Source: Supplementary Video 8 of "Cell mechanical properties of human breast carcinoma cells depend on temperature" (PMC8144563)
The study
The authors use magnetic tweezers to measure the compliance and fluidity of two human breast cancer cell lines, MCF-7 and MDA-MB-231, between 25 and 45 °C, with and without drugs against actin, myosin or microtubules.

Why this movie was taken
It is one of a set filmed at the lowest and highest temperatures, at the beginning and end of a measurement session (up to 40 min). This one is listed as a representative MCF-7 cell at 45 °C, end of the session; no drug is mentioned. Single-panel transmitted-light view, no fluorescent marker, 40-fold magnification. A 4.5 µm superparamagnetic bead coated with fibronectin is coupled to the cell; the tweezer has a sharp conical tip, placed 20 to 50 µm from the bead. The protocol is a constant 1 nN force for 2 s, then 2 s with the force off. Frame interval and the frames at which force starts and stops are not stated. Scale bar 10 µm.

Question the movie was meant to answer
How do the bead and the cell respond to the force, and what does the cell look like at this temperature late in the session?

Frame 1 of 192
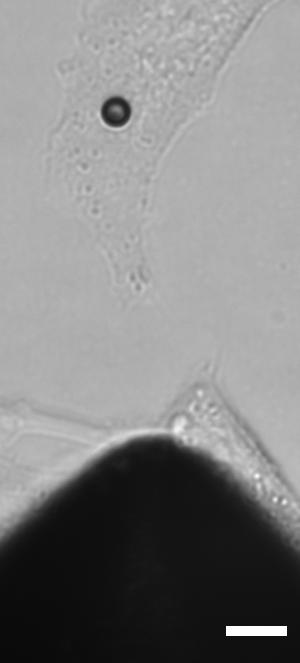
An MCF-7 breast cancer cell is holding a fibronectin-coated bead on its surface, and the experiment will use that bead as a handle on the cytoskeleton. Fibronectin is known to bind integrins, which connect through adaptor proteins such as talin and vinculin to cortical actin. Myosin II keeps this network under tension, and crosslinkers and microtubules add to its resistance. A pull toward the tweezer tip should therefore produce a fast elastic displacement, then slower creep as crosslinks slip and filaments rearrange. The recovery after release shows how much of that deformation was stored elastically. Heat can speed crosslink unbinding and motor turnover, but can also damage proteins, so the net effect at 45 °C has to be measured.

Late in the session, the cell is still spread and attached. It tapers into a thin process toward the tip, with one smooth, concave margin, as expected of an edge under tension between adhesions, and a more irregular opposite margin. Small vesicles or granules dot the thin cytoplasm, which grows denser away from the tip; no large blebs or rounding are evident. The bead sits over this thin region about 50 µm from the tip. A single frame cannot show whether force is already on, or how firmly the bead is coupled.

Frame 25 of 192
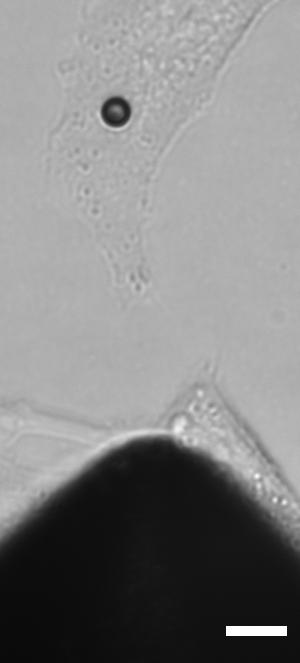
The cell holds the bead still over this stretch, with no step or creep toward the tip. The likeliest reading is a resting baseline before the pull. A force already on before the first frame is less likely, since the network would probably still be creeping, though a very stiff attachment could hide that. The bead also shows no visible wandering, so it is probably held by the cell's surface and cortex rather than loosely resting there, although a bead this size would jitter little anyway.

The cytoplasm around it is not frozen. One granule, far ahead of the bead in the part of the cell that narrows toward the thin process, travels about 0.55 µm toward that process over these 24 frames, while a granule only a few micrometres from it stays put. A steady, one-way run past a still neighbour is more like motor-driven transport than thermal jostling, though nothing here labels the motor or its track. Other granules mostly change contrast or fade, which fits small movements in and out of focus. The cell margins and the thin process hold their shape, so the adhesions appear to be bearing the cell's tension without retraction or blebbing.

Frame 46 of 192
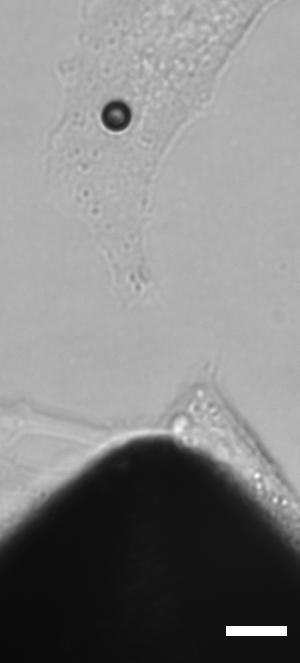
The cell now yields to a pull: its bead attachment holds still through frame 43, then gives way by about 0.6 µm toward the tip by frame 46. The sudden start and direction fit force onset and support the earlier reading of a resting baseline. This is probably the fast, mostly elastic part of the response, in which the integrin linkage and the cortical actin beneath it stretch before many crosslinks have time to slip. How much is elastic can only be judged from the creep and the recovery after release.

The strain stays local. Granules a few micrometres ahead of the bead, both cell margins and the thin process keep their places, so the surrounding cytoskeleton and adhesions probably absorb the load without the cell being dragged. The bead's centre also changes in brightness, so it may be tilting or rising slightly; some of the displacement could be pivoting on its attachment rather than shear of the cortex.

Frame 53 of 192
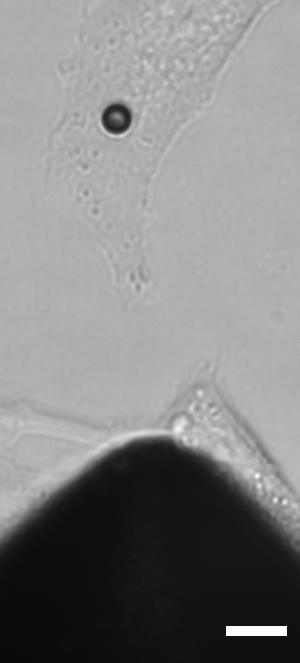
The cell keeps yielding, but more slowly, so the response has passed from a fast step into creep. The bead moves another 0.5 µm or so toward the tip over seven frames, after about 0.6 µm in the first three, bringing the total to roughly 1.1 µm. Under a steady force, that slowing probably means crosslinks around the bead are unbinding and rebinding while actin filaments slide and realign, passing load to neighbouring parts of the network. In many cells creep follows a power law, a broad spread of relaxation times with no sharp elastic-to-viscous boundary; a few frames cannot test that here.

The advance is gradual, with no jump suggesting bond rupture or bead detachment. Nearby granules and the cell margins largely hold their places, so strain remains concentrated close to the bead. The bead's centre brightened in one step as the pull began and has stayed at that level while the bead kept advancing. A small lift or tilt therefore probably came with the initial pull and was then held, so this signal gives no sign of progressive lifting during the creep. Rolling or sliding at the membrane and integrin attachment could still contribute.

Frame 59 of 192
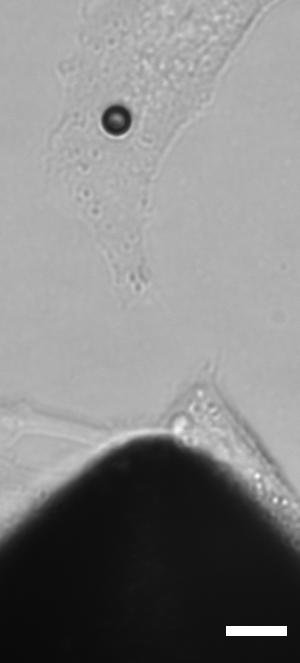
The cell is still creeping under load, and the creep is slowing further. The bead advances only about 0.2 µm toward the tip over these six frames, compared with roughly 0.5 µm over the previous seven, for a total near 1.3 µm. Steady motion without a jump or pullback suggests that force is still on and the attachment is holding. Under constant load, slowing like this is expected as the more easily rearranged crosslinks give way first and the load shifts to slower-relaxing parts of the actin network. Stretch-induced stiffening or recruitment of more integrin bonds could also contribute, and the bead's path cannot separate them.

Granules behind the bead, on the side away from the tip, stay almost in place as it moves off, and those ahead are not visibly pushed. A bright granule now stands clear of the bead's trailing edge; it lies where the bead's rim used to be, so the departing bead has probably uncovered it rather than drawn it there. The deformation is therefore probably confined to the attachment and nearby cortex, with little of the deeper cytoplasm dragged along. The cell margins and thin process still hold, with no sign of retraction.

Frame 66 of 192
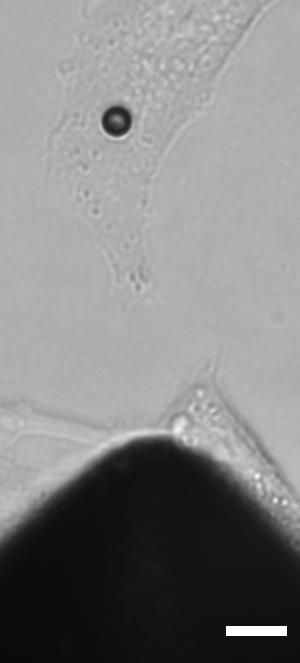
The cell keeps creeping under load, but more slowly still: the bead gains only about 0.2 µm toward the tip in seven frames, for a total near 1.5 µm. The rate has fallen at each step since onset without reaching a plateau, which suits a network with a broad spread of relaxation times better than a simple spring settling at a fixed stretch. The bead neither jumps nor falls back, so force is probably still on and enough integrin bonds are holding, although individual bonds may be turning over unseen.

A curved, vesicle-like structure a few micrometres to the side of the bead changes outline, and some granules shift or change contrast, while others behind the bead stay put. These changes are not consistently directed toward the tip, so they look more like ongoing cytoplasmic motion or focus changes than flow dragged by the bead. The neighbouring cell beside the tip keeps its taut edge and vesicles in place.

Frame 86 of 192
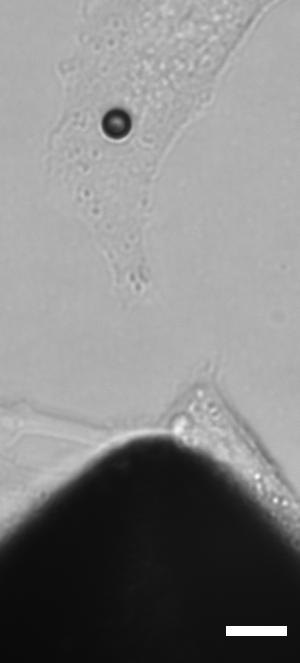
The cell is still creeping under load about 40 frames after onset, without settling. The bead advances another 0.4 µm or so over 20 frames, for a total near 1.9 µm, at a somewhat lower average rate than before. There is no jump or fallback, so force is probably still on and the linkage is holding.

This longer record allows a test of the power-law idea. From onset to here, displacement follows a single power law of time closely, with an exponent of about 0.37. In this description, 0 is an elastic solid and 1 a viscous fluid, so the cell lies between them, nearer the elastic end, probably because crosslinks and filaments keep remodelling under stress. Similar pulls on fibronectin beads gave an average of 0.39 for MCF-7 cells (PMC7417586), so this cell's fluidity is ordinary for its line. The exponent describes the bead's path as a whole and may include some rolling or tilting.

Granules ahead of the bead and the cell margins largely hold position, with only about 0.05 µm of typical movement 5 to 7 µm from the bead and less farther out. The deformation thus remains local and the adhesions show no sign of yielding.

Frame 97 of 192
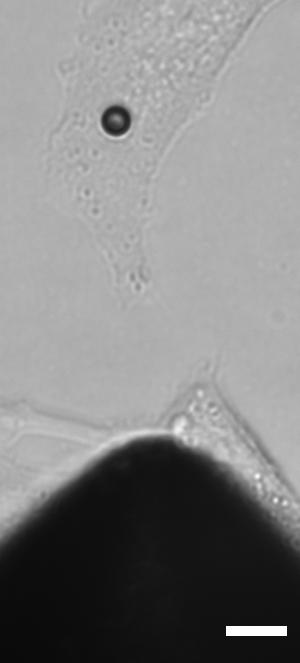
The cell is now recovering. The bead holds its most advanced position through frame 90, then reverses by frame 91 and slides back about 0.5 µm by frame 97, quickly at first and then more slowly. An abrupt reversal after steady creep most likely marks the force switching off: stretched actin and integrin linkages, no longer opposed, pull the bead back with their stored energy. If the pull lasted the stated 2 s, each frame is roughly 43 ms.

So far the cell has regained only about a quarter of the displacement, which peaked near 1.95 µm. The early recoil is about half the deformation over the same number of frames after onset (about 1 µm), and a linear power-law network with the creep exponent seen under load would have returned about 0.3 µm more by now. Some of the deformation was therefore probably not readily reversible, perhaps because crosslinks re-formed in new places, the loaded network stiffened, or the bead rolled or slipped on its attachment. The bead's centre also keeps the brightness it gained at onset, so its lift or tilt has not yet reversed with the sideways recoil. Surrounding granules and margins largely stay put, so the recoil is as local as the pull.

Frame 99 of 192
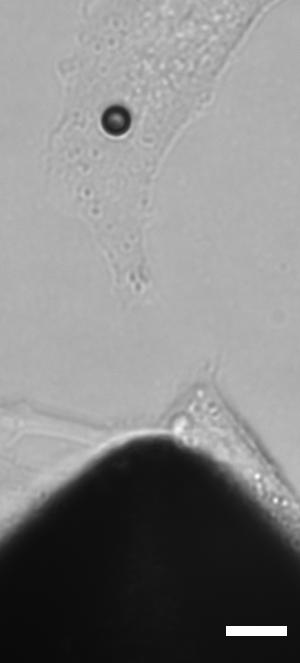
The cell is still recovering, and its recoil continues to slow. The bead slips back by about 0.06 µm over these two frames, leaving it roughly 1.4 µm toward the tip from its starting point. Its pace, near 0.03 µm per frame, is well below the first frame of recoil but far from zero, so this is a continuing relaxation and not a stop. The fast part of the stored elastic energy seems largely spent. What remains probably relaxes as crosslinks rebind and actin filaments slide back against internal friction, with a further share of the deformation likely lost to flow or bead rolling.

The bead stays seated without lurching, so the integrin linkage appears to have survived the pull. The hooked structure beside it and the nearby granules keep their places, apart from slight contrast changes that fit focus or small vesicle movements. The margins and thin process hold.

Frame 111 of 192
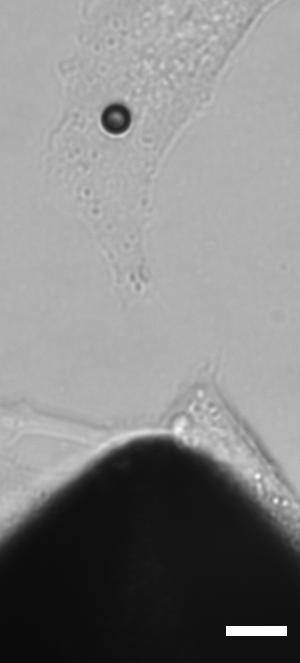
The cell is still recovering by slow relaxation. The bead slips back gradually by another 0.25 µm or so over these 12 frames, without a jump, leaving it about 1.1 µm toward the tip from its start. That pace is less than a third of the initial recoil. With force apparently off, residual tension in the stretched cortex is probably drawing the bead back as crosslinks unbind and filaments slide against internal friction. Myosin contraction could help, but a bead path alone cannot show it.

About 20 frames after release, the cell has regained a little over 40% of its peak displacement, somewhat more than half of what it gave up in the same time after onset. It lags about 0.3 µm behind the return expected of a linear power-law network, much as it did soon after release. The shortfall thus formed early and has not grown since, which fits some plastic rearrangement or bead rolling during the pull, though recovery is unfinished. Nearby granules and the cell margins largely keep their places, so relaxation stays local to the bead.

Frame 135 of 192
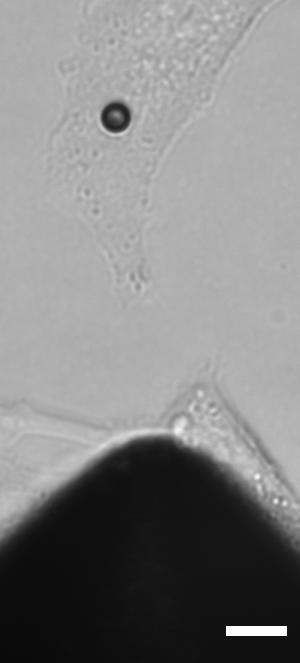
The cell keeps drawing the bead back, and its recovery is slowing further: the bead returns smoothly by about 0.25 µm over these 24 frames, roughly half its previous average pace. It remains about 0.9 µm toward the tip from its start. Residual cortical stress is probably still relaxing as crosslinks unbind and filaments slide, without any sudden bond rupture.

The cell has now regained about 55% of its peak displacement in a recovery nearly as long as the pull. A linear power-law network with the creep exponent seen under load would still retain about 30% of its deformation at this point, against about 45% here. Much of the residual can therefore be slow viscoelastic memory, but the excess of nearly 0.3 µm is far larger than the bead's frame-to-frame scatter. Plastic remodelling, a nonlinear response or bead rolling could account for it. The bead's centre has also dimmed most of the way back to its resting brightness, so its lift or tilt is reversing slowly as well.

Nearby granules flicker in contrast but mostly stay put, and the margins and thin process hold, so late at 45 °C the cell remains spread and attached.

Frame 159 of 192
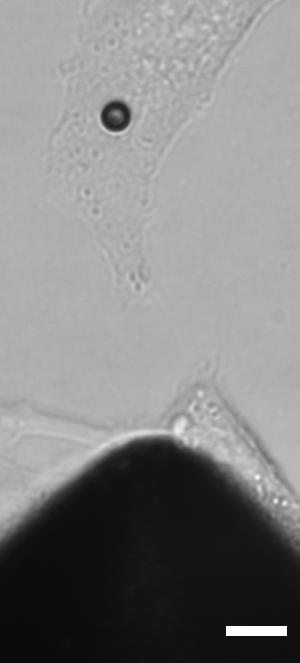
The cell is still drawing the bead back smoothly, by about 0.15 µm over these 24 frames against roughly 0.25 µm over the previous 24. The bead now sits about 0.7 µm toward the tip from its start, so a little over 60% of the displacement has been recovered. Residual stress in the cortex is probably still relaxing as crosslinks turn over and actin filaments slide back.

Recovery has now lasted longer than the pull, with no renewed step toward the tip, so the cell appears to have been left unloaded beyond the nominal 2 s. The power law fitted under load would leave about a quarter of the deformation here, against about 37% seen. The excess, near 0.25 µm, has narrowed only slightly since just after release, so a lasting plastic part is plausible, although a slow nonlinear recovery would look similar. The bead's centre is back to its resting brightness, so the lift or tilt is largely undone while the sideways offset remains.

Granules near the bead change contrast without drifting together, and both this cell and its neighbour keep their margins, with no new blebbing or retraction.

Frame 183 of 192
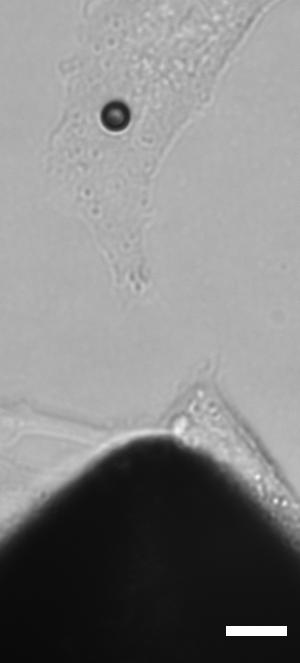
The cell is still recovering, but its return has nearly stalled. The bead slips back only about 0.05 µm over these 24 frames, roughly a third of the previous pace, leaving it about 0.67 µm toward the tip from its start, with some 65% of the displacement recovered. The power law fitted under load predicts a similar further recovery, but to about 20% of the deformation, against about 34% seen. Slow cortical relaxation could therefore explain more than half of the residual, probably as crosslinks turn over and the last stress drains away. The remaining excess of about 0.25 µm, no longer shrinking, leaves clear room for plastic remodelling or bead rolling.

One granule behind the bead fades and then reappears a little under 1 µm farther from the tip, while others stay put or fade. That isolated change fits vesicle motion or focus change better than flow following the bead. Both cells keep their margins, and the neighbour's bright granules hold position, so late at 45 °C the adhesions and cell shape remain intact.

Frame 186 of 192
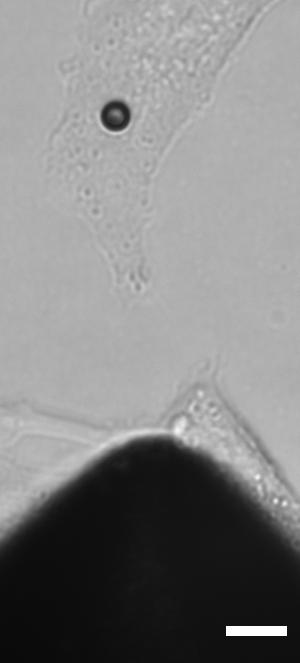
The cell holds the bead in place over these three frames, with no clear return and no new pull toward the tip. This does not show that recovery has ended: at the recent pace of about 0.05 µm per 24 frames, the cortex would move the bead less than 0.01 µm in this time, too little to separate from scatter. If the estimate of roughly 43 ms per frame is right, the interval is only about an eighth of a second. The remaining offset of about 0.67 µm could still be slow viscoelastic memory, plastic remodelling or bead rolling.

The hooked structure ahead of the bead and to its side shows as two adjoining granules, as it did in frame 183 and during the resting baseline, while others nearby keep their places. It is therefore probably a stable pair of vesicles whose separation is more or less distinct with focus, and not a vesicle that has just split. The margins of this cell and its neighbours also hold.

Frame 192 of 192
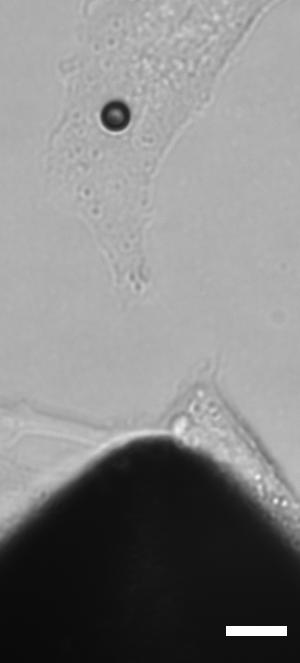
The cell ends the recording with the bead still attached and about 0.66 µm toward the tip from its start, having regained some 65% of its peak displacement of nearly 2 µm. The bead barely moves over these last six frames. At the recent pace, slow cortical relaxation would move it only about 0.01 µm, so this pause cannot tell slow viscoelastic recovery from a permanent offset.

The paired granules ahead of the bead keep their two-part outline, which fits a stable pair rather than a splitting vesicle. Other granules fade or sharpen slightly without drifting together, so the cytoplasm shows only small-scale change. Both this cell and its neighbours keep their margins.

Late in the session at 45 °C, then, this cell is still spread and adherent, and responds locally as a partly elastic, partly fluid material. How heat contributed needs comparison with other temperatures and times.

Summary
An MCF-7 cell resists a pull on its surface through a chain that, from other work, runs from fibronectin through integrins and adaptor proteins to crosslinked, tensed actin. At rest the cell held its bead still through frame 43. It then yielded about 0.6 µm toward the tip by frame 46 and kept creeping ever more slowly, to nearly 2 µm by frame 90. The bead recoiled from frame 91 and slid back with decreasing speed, about 0.5 µm by frame 97, 55% of the displacement by frame 135 and 65% by frame 183. It ended about 0.66 µm from its start.

If the pull lasted the stated 2 s, each frame is roughly 43 ms: about 1.9 s of rest, 2 s of loading and 4.4 s of recovery. The fast step is probably mainly elastic stretch, and the creep and slow return probably reflect crosslink turnover and filament sliding. The cell margins and most granules held their places, so the deformation stayed local.

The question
The movie answers this partly. The response is clear: onset at frame 44, creep to frame 90, recoil from frame 91 and incomplete recovery at frame 192. The cell behaves as a partly elastic, partly fluid material; under load the bead path follows a power law with an exponent of about 0.37, close to a published MCF-7 average of 0.39 (PMC7417586). The bead stays attached throughout. At 45 °C late in the session, the cell remains spread, with intact margins and no evident large blebs or rounding (frames 1, 159, 192). One granule ran about 0.8 µm toward the thin process during the first 40 frames, before the pull, at roughly 0.5 µm/s, so directed transport probably continues. One unlabelled cell cannot show what heat or time contributed, separate cortical strain from bead rolling, or establish viability. The final offset may be slow recovery or permanent change.

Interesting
First, granules and margins barely follow the bead. While it moves nearly 2 µm, structures 5 to 7 µm away typically shift about 0.05 µm and those farther off about 0.02 µm. The cell's upper cortex may shear with little coupling to the deeper cytoplasm, or the bead may slide or roll locally. Confidence in the cause is moderate, since granule depth is unknown. Imaging labelled actin and organelles in three dimensions during a pull would test it.

Second, the early recoil (about 0.5 µm in seven frames) is half the early yielding (about 1 µm in seven). A linear power-law network would have recovered 0.3 µm more by frame 97, and about 0.25 µm of that shortfall remains at the end. It forms early, so some irreversible change probably happened during the pull; partial recovery after one pulse has been reported for cells in such measurements (PMC7417586). Crosslink remodelling, stiffening under load or bead rolling could cause it. I am fairly sure of the difference but unsure of its cause. Repeated pulls, longer recovery and beads with an orientation mark would separate these.

Third, this bead moves four to five times as far as those in the study's other MCF-7 movies, which peak near 0.4 µm (45 °C start of session, and 25 °C end) and 0.5 µm (25 °C start). Heat with time could have softened this cell, but its bead may also sit on a more compliant region or be held by fewer bonds, and bead displacement varies widely between individual measurements (PMC7417586). Confidence in a heat effect is low from single cells. Many cells at each temperature and time, with bead position recorded, would tell.

